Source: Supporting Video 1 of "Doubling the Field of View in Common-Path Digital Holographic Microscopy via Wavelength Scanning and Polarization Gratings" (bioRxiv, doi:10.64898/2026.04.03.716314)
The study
The authors develop a label-free quantitative phase microscope in which the light from the sample interferes with a sideways-shifted copy of itself. Images of two different sample regions (replicas) therefore overlap on the camera. The shift depends on illumination wavelength, and an algorithm uses holograms with different shifts to try to separate the two regions.

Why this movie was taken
It tests the single-shot mode on a dynamic sample, a yeast culture. The file's caption gives no detail; it is matched to the paper's yeast sequence. There is no stain or marker: grey level represents reconstructed phase (optical delay through the sample). The sample was lit with 464 and 630 nm together, and each colour-camera frame was split into blue and red channels. Objective 40x/0.65. One panel; which of the two separated fields it shows is not stated. The paper gives 0.2 s between frames, so 76 frames would span about 15 s. No clock or scale bar is visible in the first and last frames.

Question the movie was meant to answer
What do the yeast cells do over the sequence, and how cleanly is each cell reconstructed from frame to frame?

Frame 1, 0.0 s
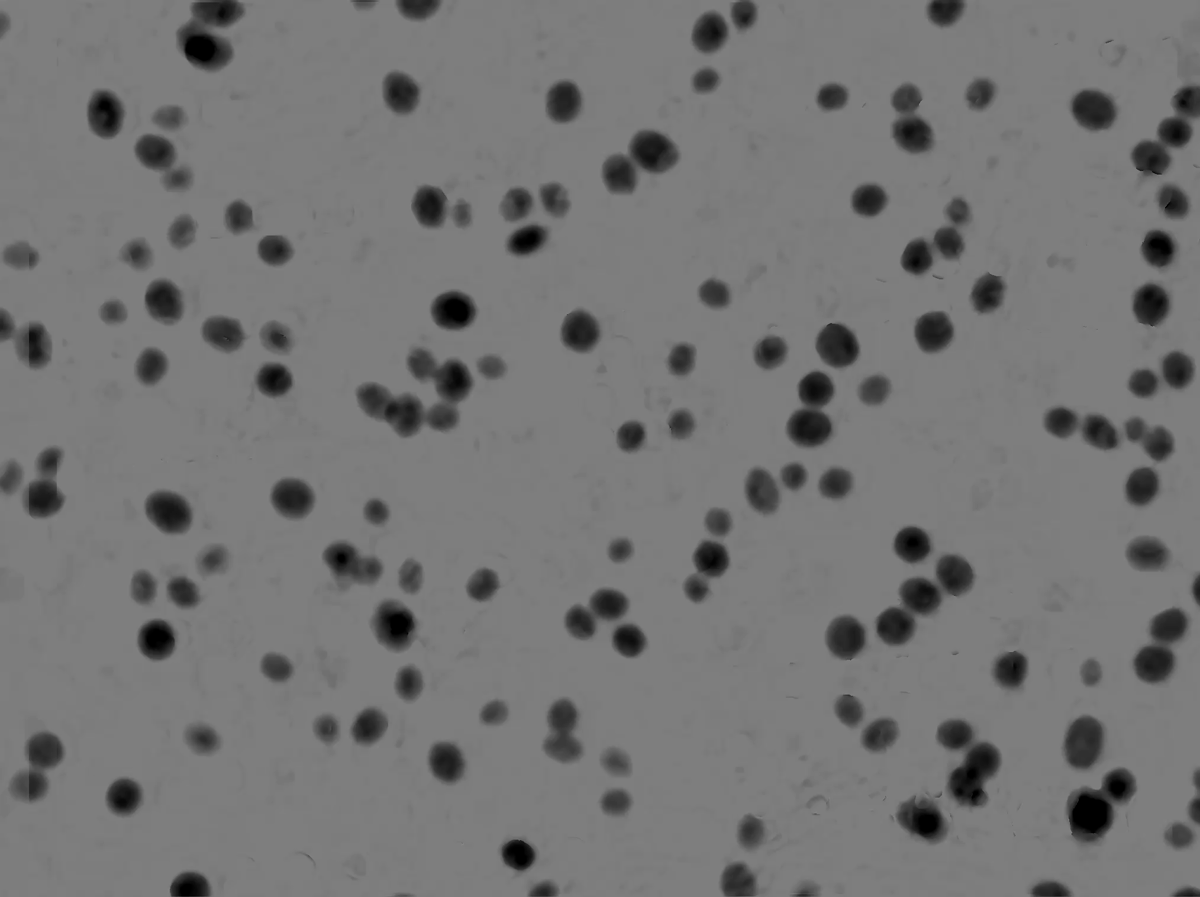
These are budding-type yeast, probably baker's yeast, though the background names no species. Each cell is a rounded, walled body packed with protein and organelles, including a more watery vacuole. The cytoplasm slows light more than the medium does, so grey level reports refractive-index difference times thickness, and a darker cell is thicker, denser or both. Yeast have no flagella and do not crawl, so any travel must come from fluid flow, settling or Brownian motion. In other work budding takes roughly 1.5 hours or more per cycle, so about 15 s can test movement and contacts but hardly growth.

At the start the culture is a sparse, mostly single-layer suspension. Most cells are smooth, round to oval and separate, while others touch in pairs or short chains, such as the row of similar-sized cells in the close-up. Small cells beside larger ones could be buds or daughters, but contact alone cannot show it. Pale cells may be small or thin, less dense, or incompletely separated from the overlapping replica. A few cells carry straight internal seams or ragged edges, which are more likely reconstruction errors than organelles. One still frame cannot show whether cells are drifting or settled.

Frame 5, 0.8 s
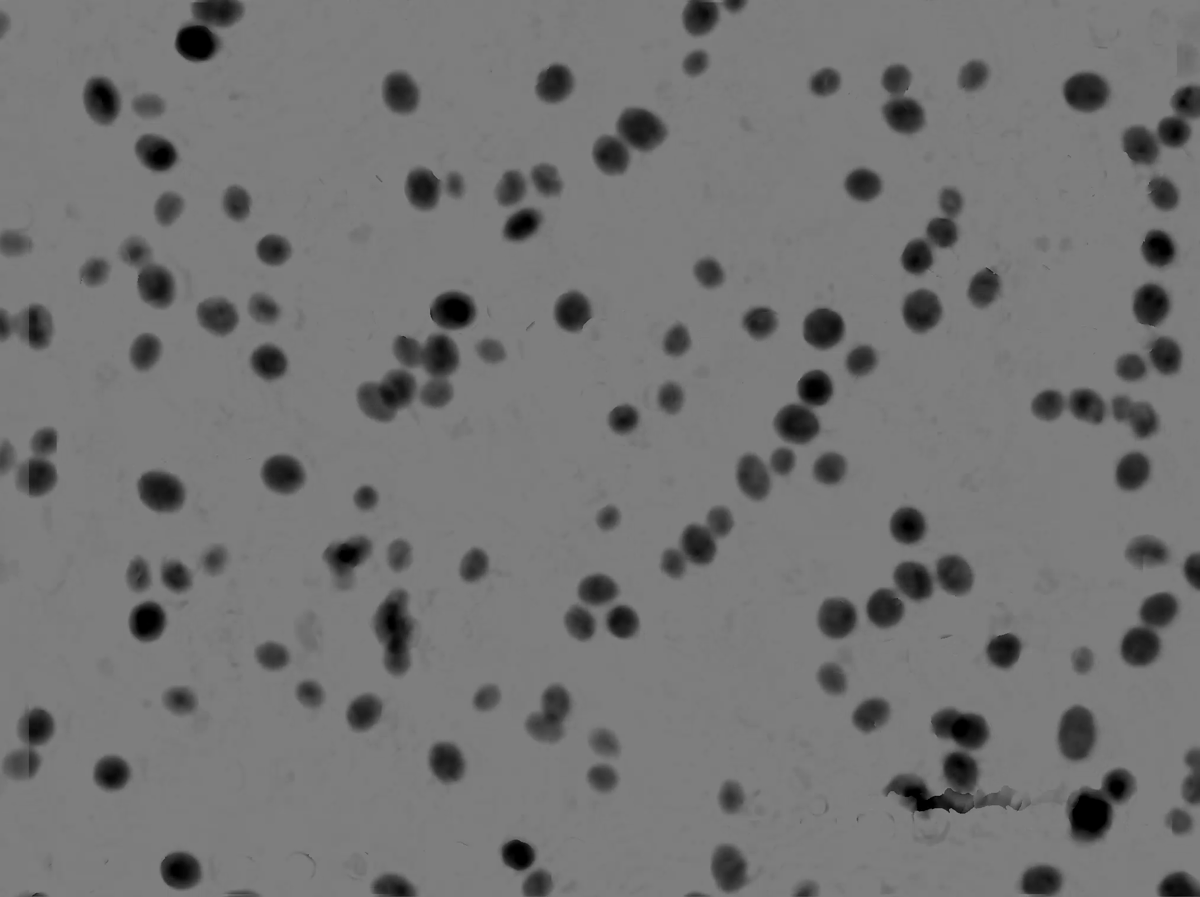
The culture is being carried by a slow flow, while a minority of cells are held in place, probably adhering to the glass. Most cells shift the same way, up and slightly left, by roughly half a cell diameter, too coherent for Brownian motion. Stage drift is excluded because scattered cells, including the densest large one at lower right, stay put.

This sorts the contacts. In the close-up row the outermost cell stays while its neighbours slide past, so that contact was not a physical bond; some pairs elsewhere keep their spacing, as bud-linked cells or simply co-drifting ones would. Below the row, two cells come to overlap with a darker lens between them, as expected when delays add along the light path, so the cells lie at more than one height, and "mostly single-layer" was too strong.

One drifting cell briefly broke into dark and pale ghosts, then returned intact, and a jagged streak now replaces a ragged cell. Both are probably reconstruction failures, not lysis.

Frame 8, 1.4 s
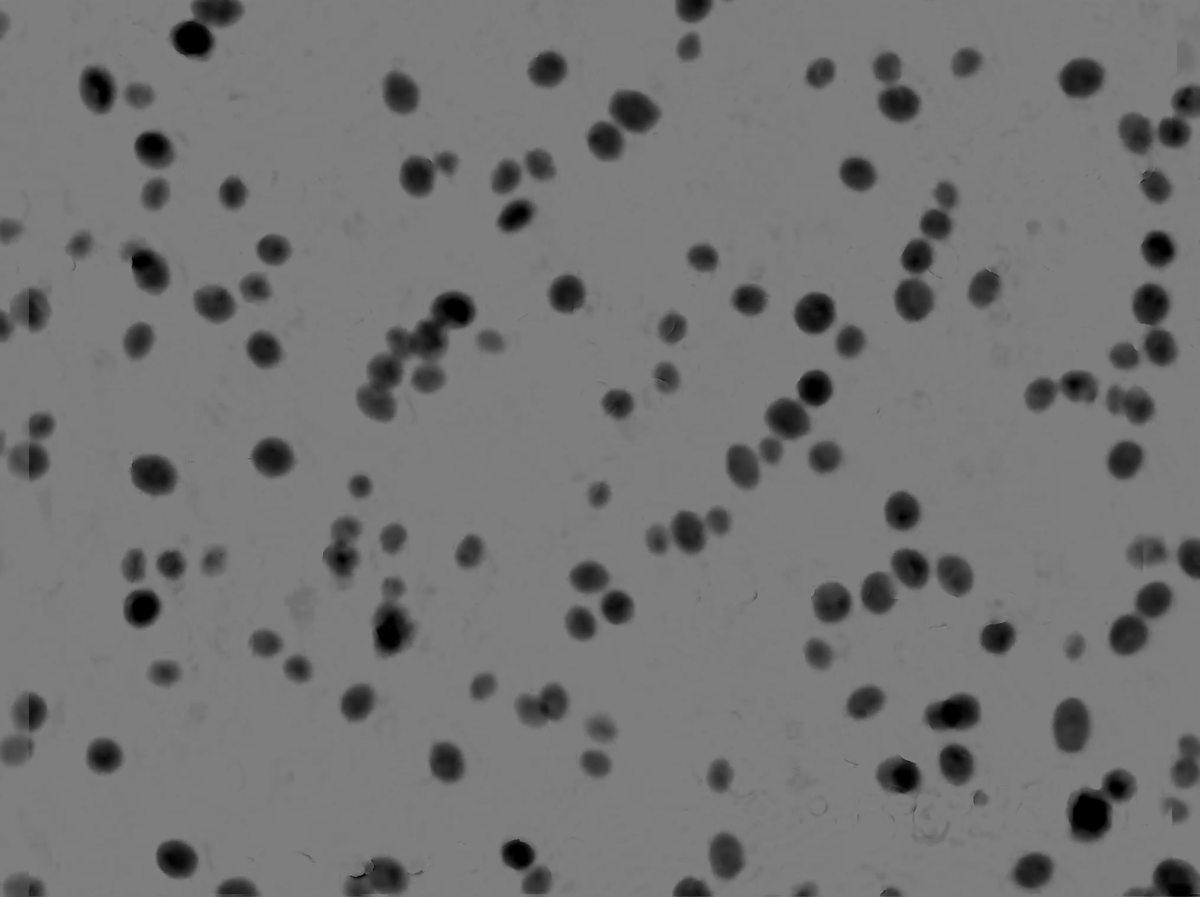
The flow keeps carrying the yeast the same way, but not all at one speed. The typical small, pale cell keeps pace with the large, dense ones, yet about a quarter of the small ones move at least 1.4 times as far, against fewer than a tenth of the large, while the stuck minority still has not moved. That spread suggests shear, with flow slowest at the glass. The fastest small cells probably ride higher because they settle more slowly, though size clearly does not fix speed.

Unequal speeds pull chance groups apart. In a central three-cell row, the small leading cell outruns the larger middle one while the trailing cell stays fixed, so these were not a bonded chain. Elsewhere drifting cells pass across stuck ones: a pale cell emerges upstream-to-downstream from a dense clump at left of centre, and at far left a drifter's edge darkens where it overlaps a stationary cell. Both fit layers at different heights.

The jagged streak vanished within 0.2 s, leaving a compact cell, which strengthens reconstruction failure over lysis. No budding is visible.

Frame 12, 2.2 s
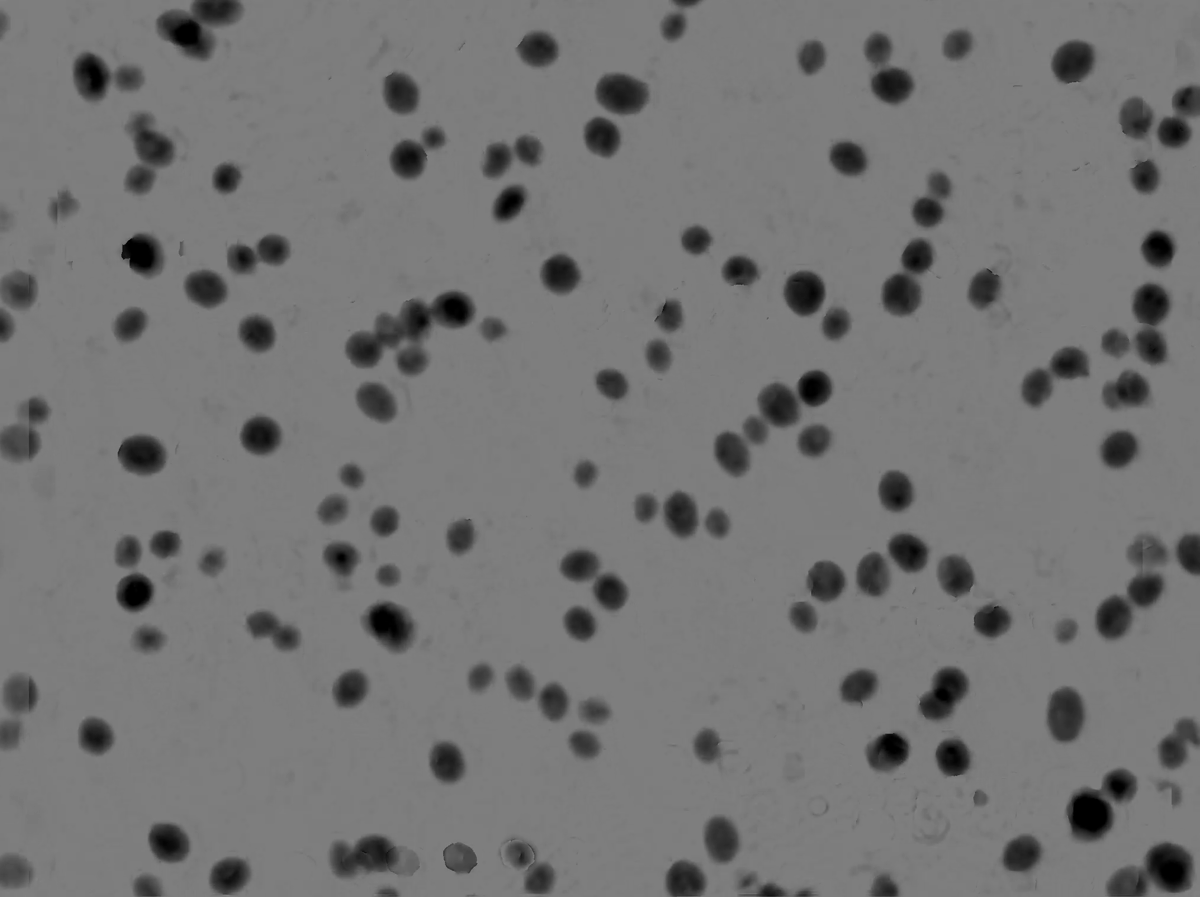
Flow still carries most of the yeast, but the stuck group is growing. Near the top, the smaller of two touching cells, which had drifted together since 0.0 s, stops at about 1.6 s while its large oval partner carries on around it, so that pair was probably not bonded. A dense cell at upper left has almost halted as well. Both have probably caught on the glass.

Where drifters meet stuck cells they behave in two ways. Right of centre, a large oval touching a stuck cell has nearly stopped advancing along the stream and slips sideways in contact, probably because both lie at one height and their rigid walls force it around. Others slide over each other: the dark-lens pair is separating as one cell outpaces the other, and a very dark body near the top edge opens into two overlapping cells. In the left-of-centre clump, drifters leave the stuck large oval at its tail, so that chain was not bonded.

One dark cell along the lower edge abruptly becomes a pale ring beside evenly spaced pale discs, probably failed replica separation, not lysis. Growth remains undetectable.

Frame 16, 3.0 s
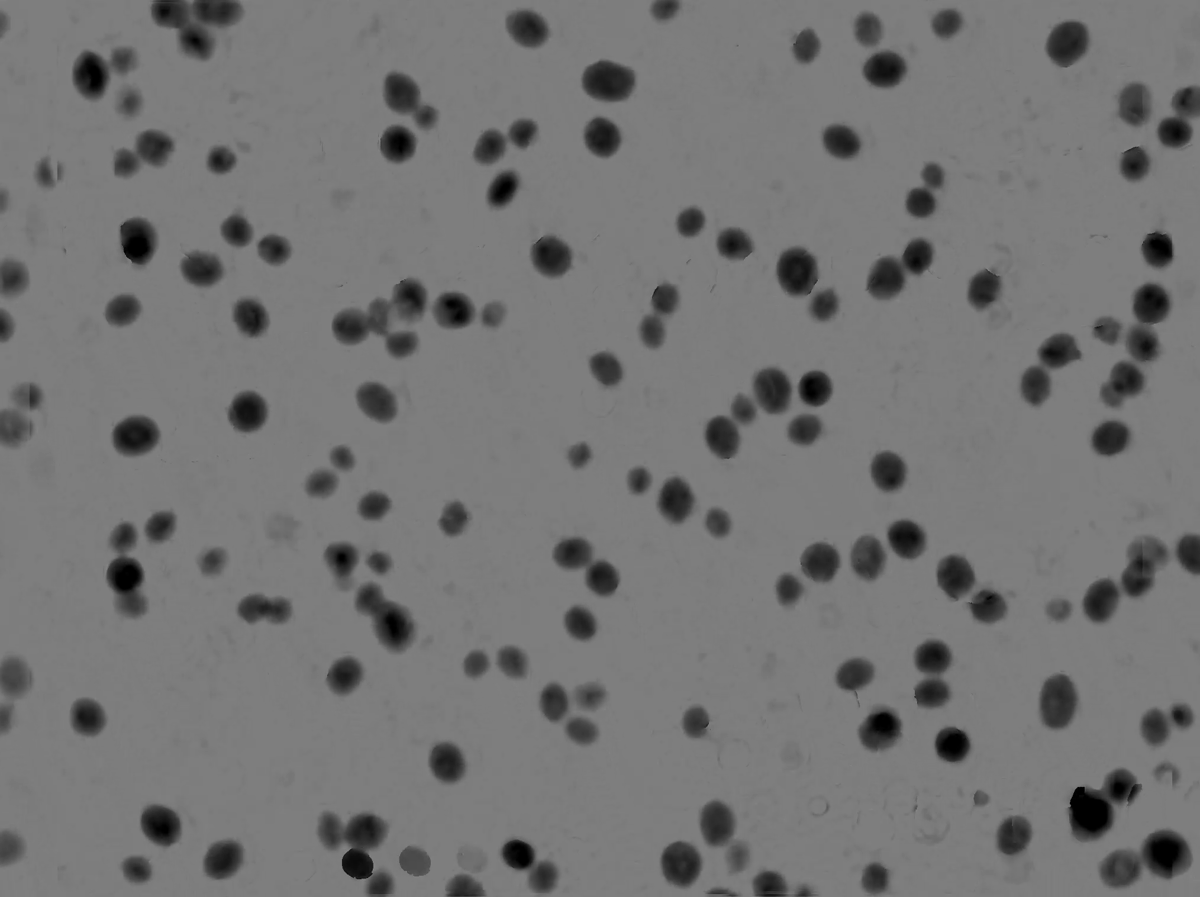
The flow is still shearing the yeast suspension past a set of adherent cells that keeps growing: at right, another drifter glides to a halt over about two seconds and is almost still by 3.0 s. Faster cells are both catching slower ones and leaving them. At lower left, a small pale cell closes on a large dense drifter and reaches its trailing edge. At right of centre, a drifter newly touches a stuck cell. Both are chance collisions, so neither is evidence of budding.

Other overlaps resolve. The dark-lens pair now lies apart, its upper cell having moved much farther. From the big stuck cell at lower left, a smaller cell gradually slides out on the downstream side, so part of that darkness was stacking. Near the top, the large oval drifter has pulled clear of the partner that stopped, so that contact did not hold.

Along the lower edge, the pale ring became a dark cell again within 0.2 s and stayed in place, strengthening the case against lysis. The sharp dark disc and evenly spaced pale discs appearing suddenly at 3.0 s are probably another separation failure, not arriving cells.

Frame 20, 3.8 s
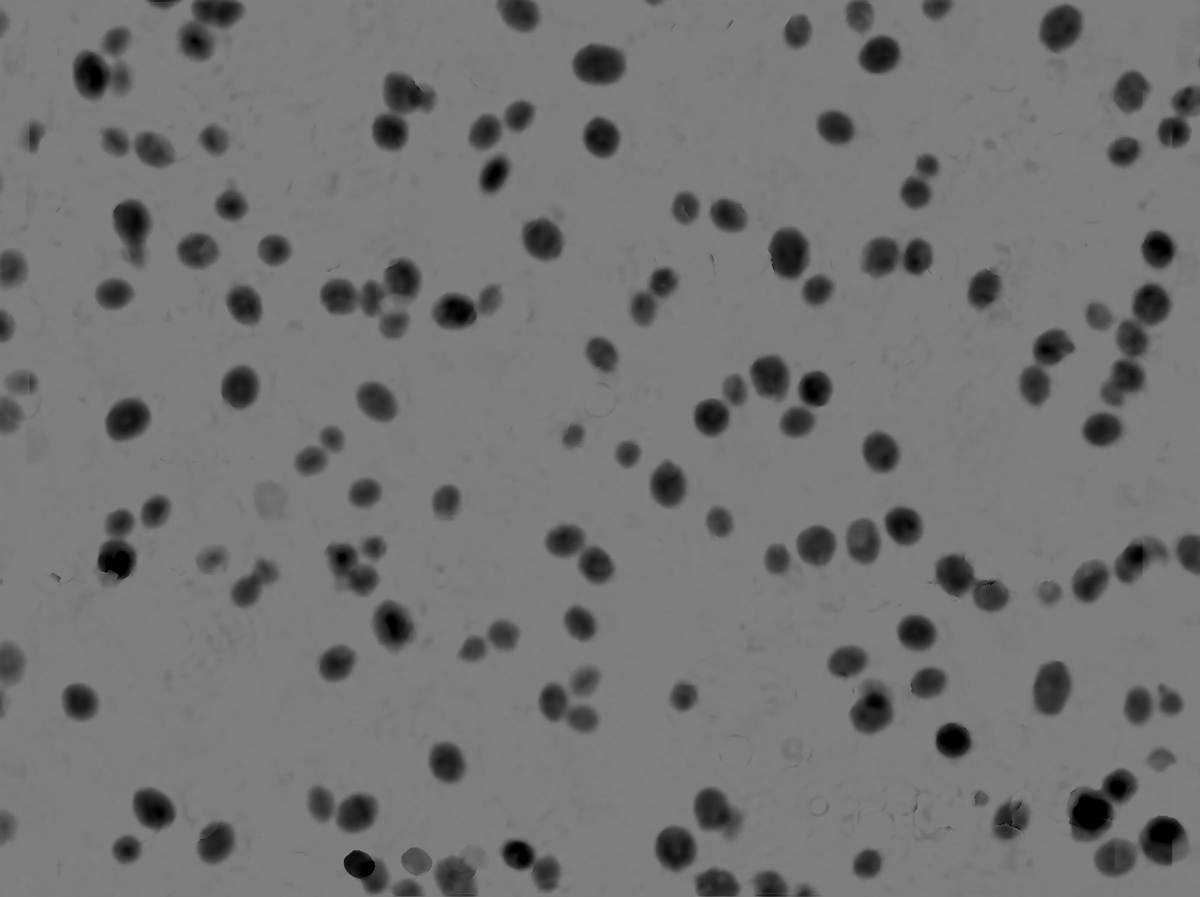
The same shear flow keeps sorting the yeast by height, and it now produces a convincing false bud. At upper left in the close-up, a large dense cell drifts downstream and a small pale lobe appears at its trailing end within 0.8 s. That is far too fast for growth, so a slower cell hidden in its dark end is probably being uncovered.

The reverse happens at lower left: the small pale cell behind the dense drifter slides almost wholly into its outline. They were therefore at different heights, not simply colliding as I implied. A jagged notch then appears in the dense cell, probably because the summed delay exceeds what phase unwrapping handles.

Nearby, a touching pair swings through roughly 45 degrees at nearly constant spacing, as a linked pair turning in shear would, though chance passing is possible.

Along the lower edge, the discs vanish at 3.2–3.4 s and return in the same places, unmoved by flow, supporting replica-separation failure.

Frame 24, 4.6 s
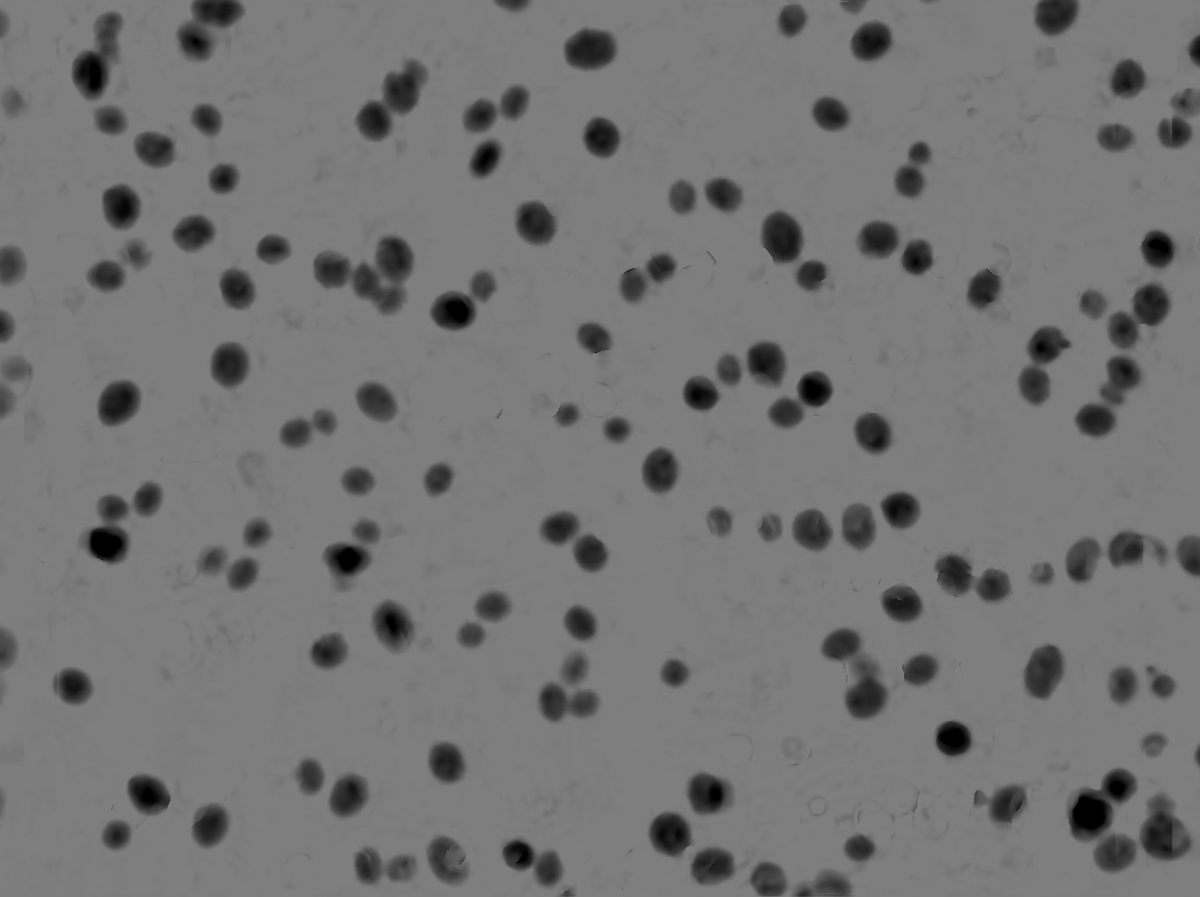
The shear flow now resolves both look-alikes from the last interval. At upper left, the dense drifter pulls clear of its pale "bud", which stays where it was, so the lobe was a separate, apparently stuck cell. The pair I described as possibly linked also comes apart, its smaller member running ahead. That swing was therefore one cell passing another, not a bonded pair turning.

Flow makes new false buds the same way. Right of centre toward the bottom, a pale cell slides out on the downstream side of a large dense one. Nearby, another large cell's pale side lobe slips into its outline, leaving a darker core. In the left-of-centre clump, a drifter moves over a stuck cell and their delays add to near black.

Two more drifters come to rest, probably on the glass: a dense cell at lower right by about 4.0 s, and a large one at right, which glides to a stop against the cell that halted earlier.

A very pale, horseshoe-shaped body travels at about twice the typical speed. It could be an empty dead cell or poorly separated replica signal.

The lower-edge discs vanish by 4.2 s, leaving ordinary cells.

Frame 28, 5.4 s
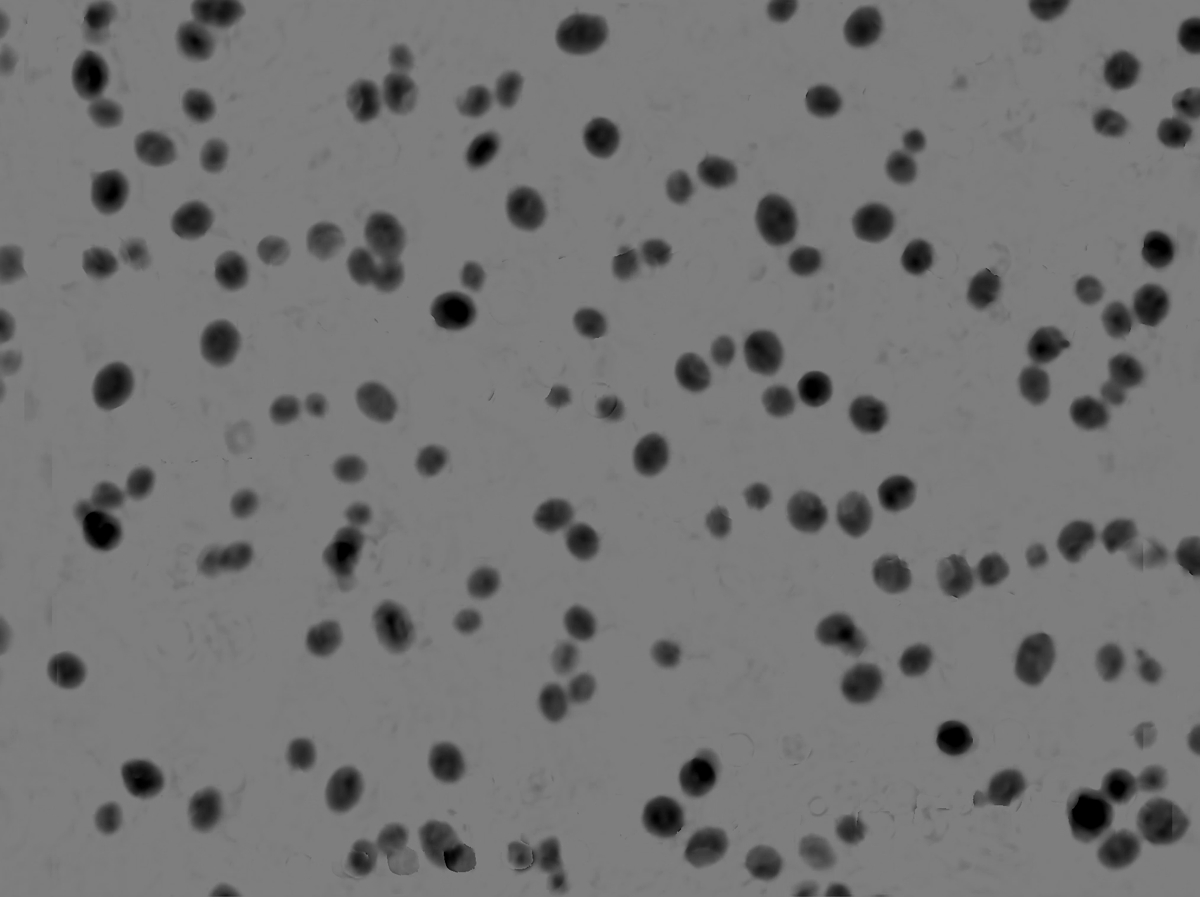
The same shear flow keeps shuffling the yeast, and most overlaps now run to completion, which favours passing at different heights over attachment. In the lower right-centre chain, a pale middle cell leaves the larger cell behind it and slides into the one ahead, making a new dark lens. It travels about twice as far as either neighbour, so it probably rides higher. At left, a pale lobe emerges from the leading edge of a large dense drifter, and near the bottom the recently darkened cell gains a lobe on its downstream side, as if its hidden partner is coming out.

In the close-up, the row of pale cells breaks up: one small cell runs ahead while the other stays put, so that line was chance alignment.

At upper left of centre, a stationary cell and its drifting neighbour both fade within about 0.4–0.8 s with outlines intact, too fast for growth or loss of dry mass; reconstruction error is likelier. The lower-edge discs also return suddenly at 5.4 s, again with a stuck dark cell turning into a pale ring.

